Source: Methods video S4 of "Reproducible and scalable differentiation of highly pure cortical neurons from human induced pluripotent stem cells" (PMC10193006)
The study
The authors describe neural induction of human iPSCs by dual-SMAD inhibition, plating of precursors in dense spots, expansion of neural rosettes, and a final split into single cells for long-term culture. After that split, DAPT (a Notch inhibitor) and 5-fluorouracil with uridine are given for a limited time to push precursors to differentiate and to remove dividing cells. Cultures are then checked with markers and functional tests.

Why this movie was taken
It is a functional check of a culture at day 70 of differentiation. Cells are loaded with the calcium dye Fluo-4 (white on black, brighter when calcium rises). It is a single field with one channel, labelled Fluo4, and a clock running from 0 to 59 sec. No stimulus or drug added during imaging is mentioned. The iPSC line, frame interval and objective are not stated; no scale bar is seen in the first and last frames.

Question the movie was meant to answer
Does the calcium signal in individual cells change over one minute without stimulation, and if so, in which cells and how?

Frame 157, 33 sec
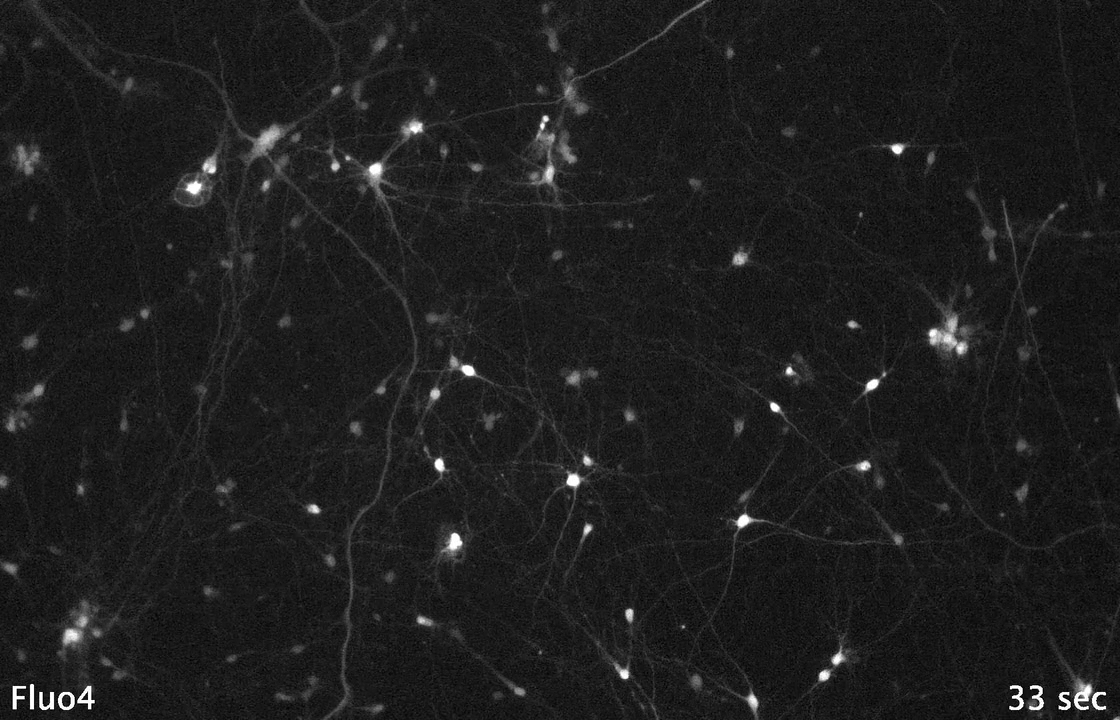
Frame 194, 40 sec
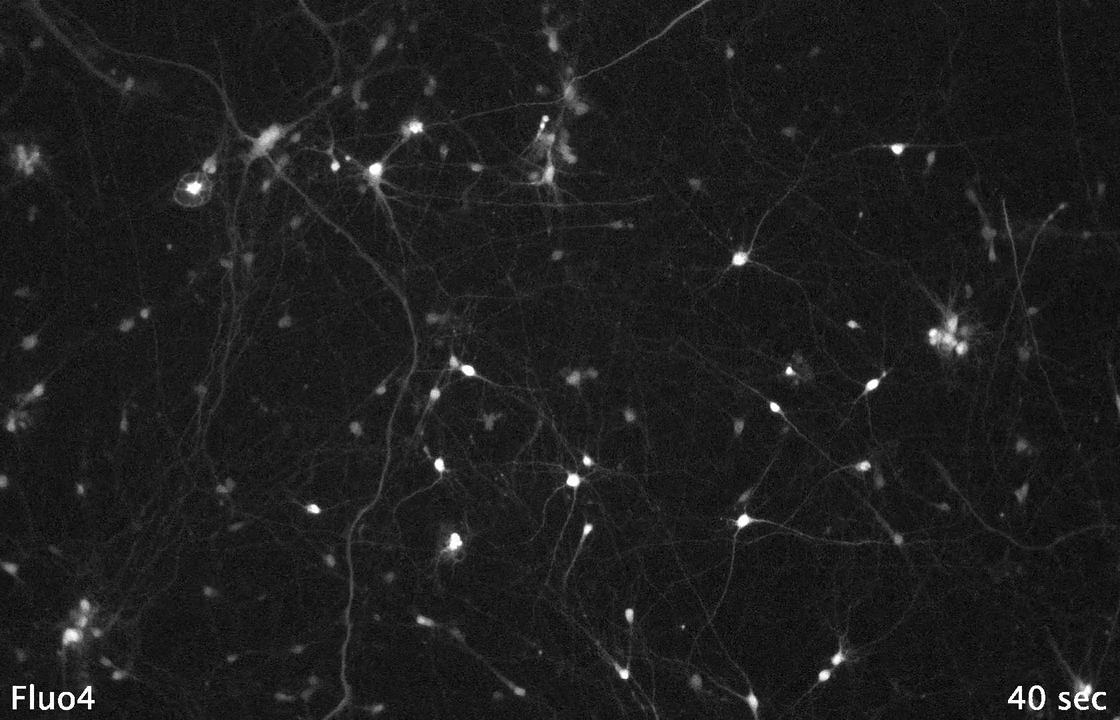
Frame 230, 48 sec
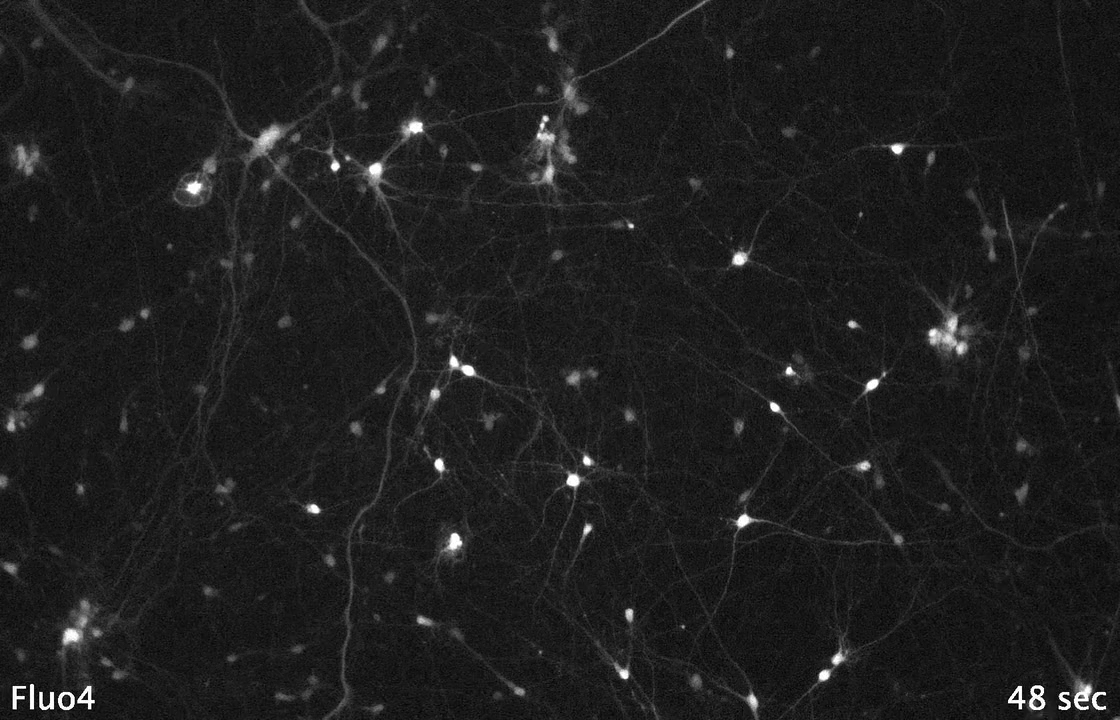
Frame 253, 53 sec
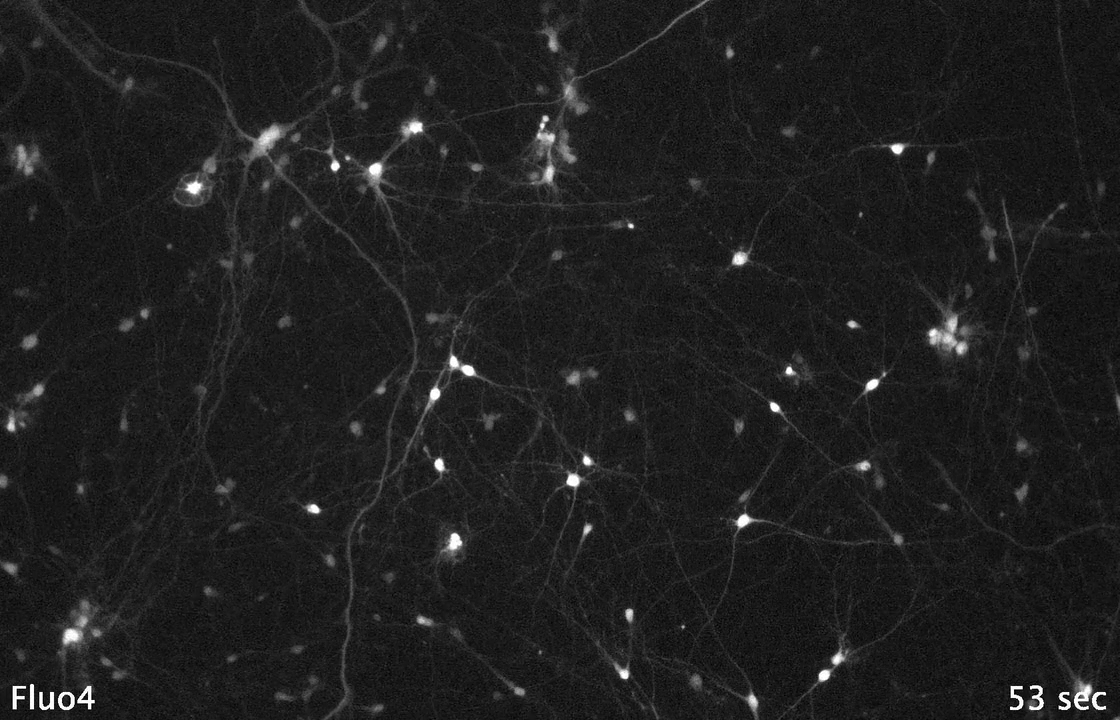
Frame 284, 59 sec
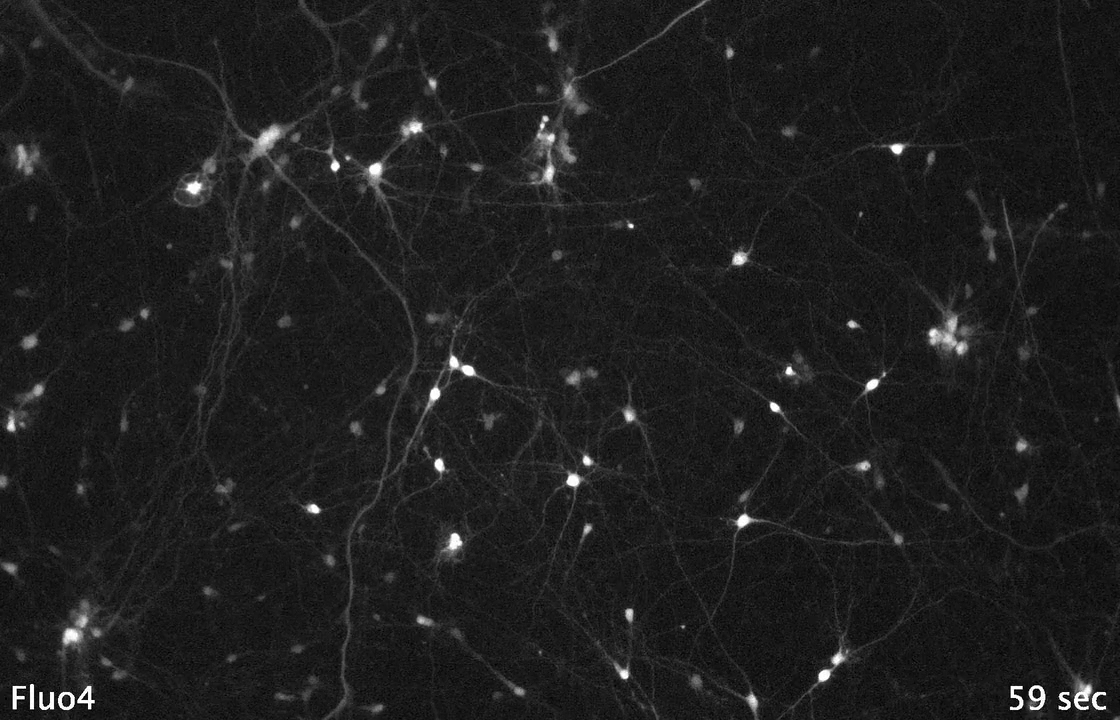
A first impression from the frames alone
Neurites that stay bright with the soma suggest sustained firing or a plateau, not slow clearance. Seen: the soma, stout process and fine ascending neurite brighten near 49 sec, and all three still appear raised in every later sampled frame up to 59 sec. In four other cells measured earlier, a neurite lost half its rise in about 2 sec while its soma took 4 to 7 sec. If this cell's thin neurite clears at a similar rate, calcium must still be entering it about 10 sec after onset. Inference: the cell has probably entered sustained spiking or a depolarized plateau. This bears on the question left open in the notes, where slow clearance or dye saturation could explain the bright soma, because the fine neurite is well below saturation. The star-shaped neuron's processes also stay visible after 32 sec and may be a second case. Neurite decay could then sort reversible bursts from sustained states in movies of this kind.

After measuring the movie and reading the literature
A neuron's calcium switches on and stays on
In one human stem-cell-derived neuron, calcium rose along the cell body and branches within about a second and stayed up until the film ended ten seconds later, while the branches of all 13 comparison neurons faded, so calcium was probably still entering this cell, though its cause was not tested.

Whether a neuron's calcium is being held up, or is merely slow to clear, is hard to judge from a bright cell body. Thin branches usually clear faster, so a branch that stays bright suggests that calcium is still entering. No voltage recording or drug accompanies this movie, so the electrical cause proposed by the first reader cannot be tested here.

What is seen holds up. At 49.3 s the neuron below the touching pair steps up in its soma, stout process, two lower branches and ascending neurite. Four clean segments kept 1.01, 1.05, 0.91 and 1.01 of the early rise 7.3 s later. I then measured every active cell with enough neurite, masking nearby somata. The target never fell below 0.96 of its peak; all 13 comparison cells fell to 0.58 or lower within 7 s. Drift, brightening, repeated frames and frozen compression do not explain this.

Some results weaken the reader's argument. Only 9 of 13 cells had half times of 1.5-3.6 s; four took 5.0-8.8 s, including the 40 s cell the reader used as a 2 s example. Unclipped pixels do not exclude saturated dye. The target fired only once, so its own clearance is unknown. Four active cells could not be tested, two of them with held somata.

The star neuron, which the reader offered as a possible second case, helps. In 6 of 6 branch sectors its first rise fell to 0.26-0.57 within a few seconds, then after 32 s held until the end, at 0.90-1.04 of the first peak in four sectors, 0.73 in one and 1.42 in one. Similar brightness thus both cleared and persisted. Some pixels rising near 32 s decayed quickly, and neighbours fire then, so overlap is possible.

I infer continuing calcium entry or release in the target at about 75%, and an electrical cause at about 55%. Tonic spiking and plateau are not separable at 4.8 frames per second. Store-driven elevation and Fluo-4-induced long spikes remain open.

The source paper marks this neuron as active in Fig 5A but I found no mention of duration or neurites (Fig 4 and fx1, checks, show no calcium data). The nearest known result is the dendritic calcium plateau during tonic firing; evoked plateaus in cultured cortical neurites are also known and need no spikes. What is left as new is the instance: two of 15 testable cells in one culture. The decisive test is voltage recording during the hold, with tetrodotoxin or an L-type blocker.

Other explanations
1) Slow clearance. Half time would have to be >=36 s in the down branch and longer elsewhere, against 8.8 s for the slowest of 13 cells. Not excluded for the target, whose own clearance was never seen. About 10%.
2) Dye saturation in neurites. Unclipped pixels do NOT rule it out, contrary to the first reader: a thin process is dim even with full dye. Against: target dF/F0 0.8-1.6 lies within the range of cells that decayed (0.3-2.3), though F0 includes other tissue; star branches decayed from a similar level. About 8%. With saturation, calcium could be falling unseen.
3) Store release with store-operated entry: elevations up to about 300 s occur in striatal neurons under TTX (PMC6927941). The rise across the arbor within about 1 s fits less well, but onset order was not resolved. About 15%, counted within "entry or release".
4) Fluo-4 or light effect, or failing calcium control: Fluo-4 AM induced long spikes in SCN cells (PMC2835761); the slow pre-step ramp is compatible. As sole account about 10%; as trigger of an electrical plateau, open.
5) Soma glow, drift, repeated frames, frozen compression, overall brightening: rejected by checks.

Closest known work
Nearest: PMC3749121 (opened, passages): during 10 Hz tonic firing in thalamic reticular neurons, dendritic calcium reaches a plateau near the 20th spike, shown not to be dye saturation. Same: flat dendritic plateau from ongoing firing. Differs: evoked, patch-verified, other cell type.
PMC10673841 (opened, passages): mechanically evoked plateaus of about 42 s in rat cortical cultures, in somata and neurites, L-type, with depolarization, not needing spikes. Same: held neurite signal. Differs: evoked, rat, jRCaMP1b.
PMC11452489 (opened, passages): spontaneous cultured neurons; strong calcium signals come from spikes on plateaus. Differs: plateaus of about 0.2-0.5 s.
PMC6927941 (opened, passages): slow elevations up to 300 s under TTX.
PMC2835761 (opened, passages): Fluo-4-induced spikes of 5-60 s.
PMC10560759 (opened, passages): human iPSC cortical neurons, event decay 2.3-2.8 s; no held state in passages read.
PMC13099384, PMC11348887 (opened, passages): human stem-cell cultures, spontaneous transients; no neurite-hold analysis in passages read.
Left as new: only the instance, an unstimulated hold across soma and neurites in two cells of one human iPSC culture, with the star's clear-then-hold contrast.

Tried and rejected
Soma glow, drift, repeated frames, frozen compression and overall brightening do not explain the hold. Segments dropped: the first ascending piece (bright neighbour in its background ring) and the very far ascending piece (earlier events of other cells). My first automatic masks included neighbouring somata and gave false long half times, e.g. >13.4 s for (542,136) and >50.9 s for (587,529); with somata masked these are 8.8 and 3.1 s, so the a check values are replaced. A soma-only count of held cells was rejected because somata clip and several hits lie on one cell. "Unclipped, so not saturated" was rejected as reasoning.

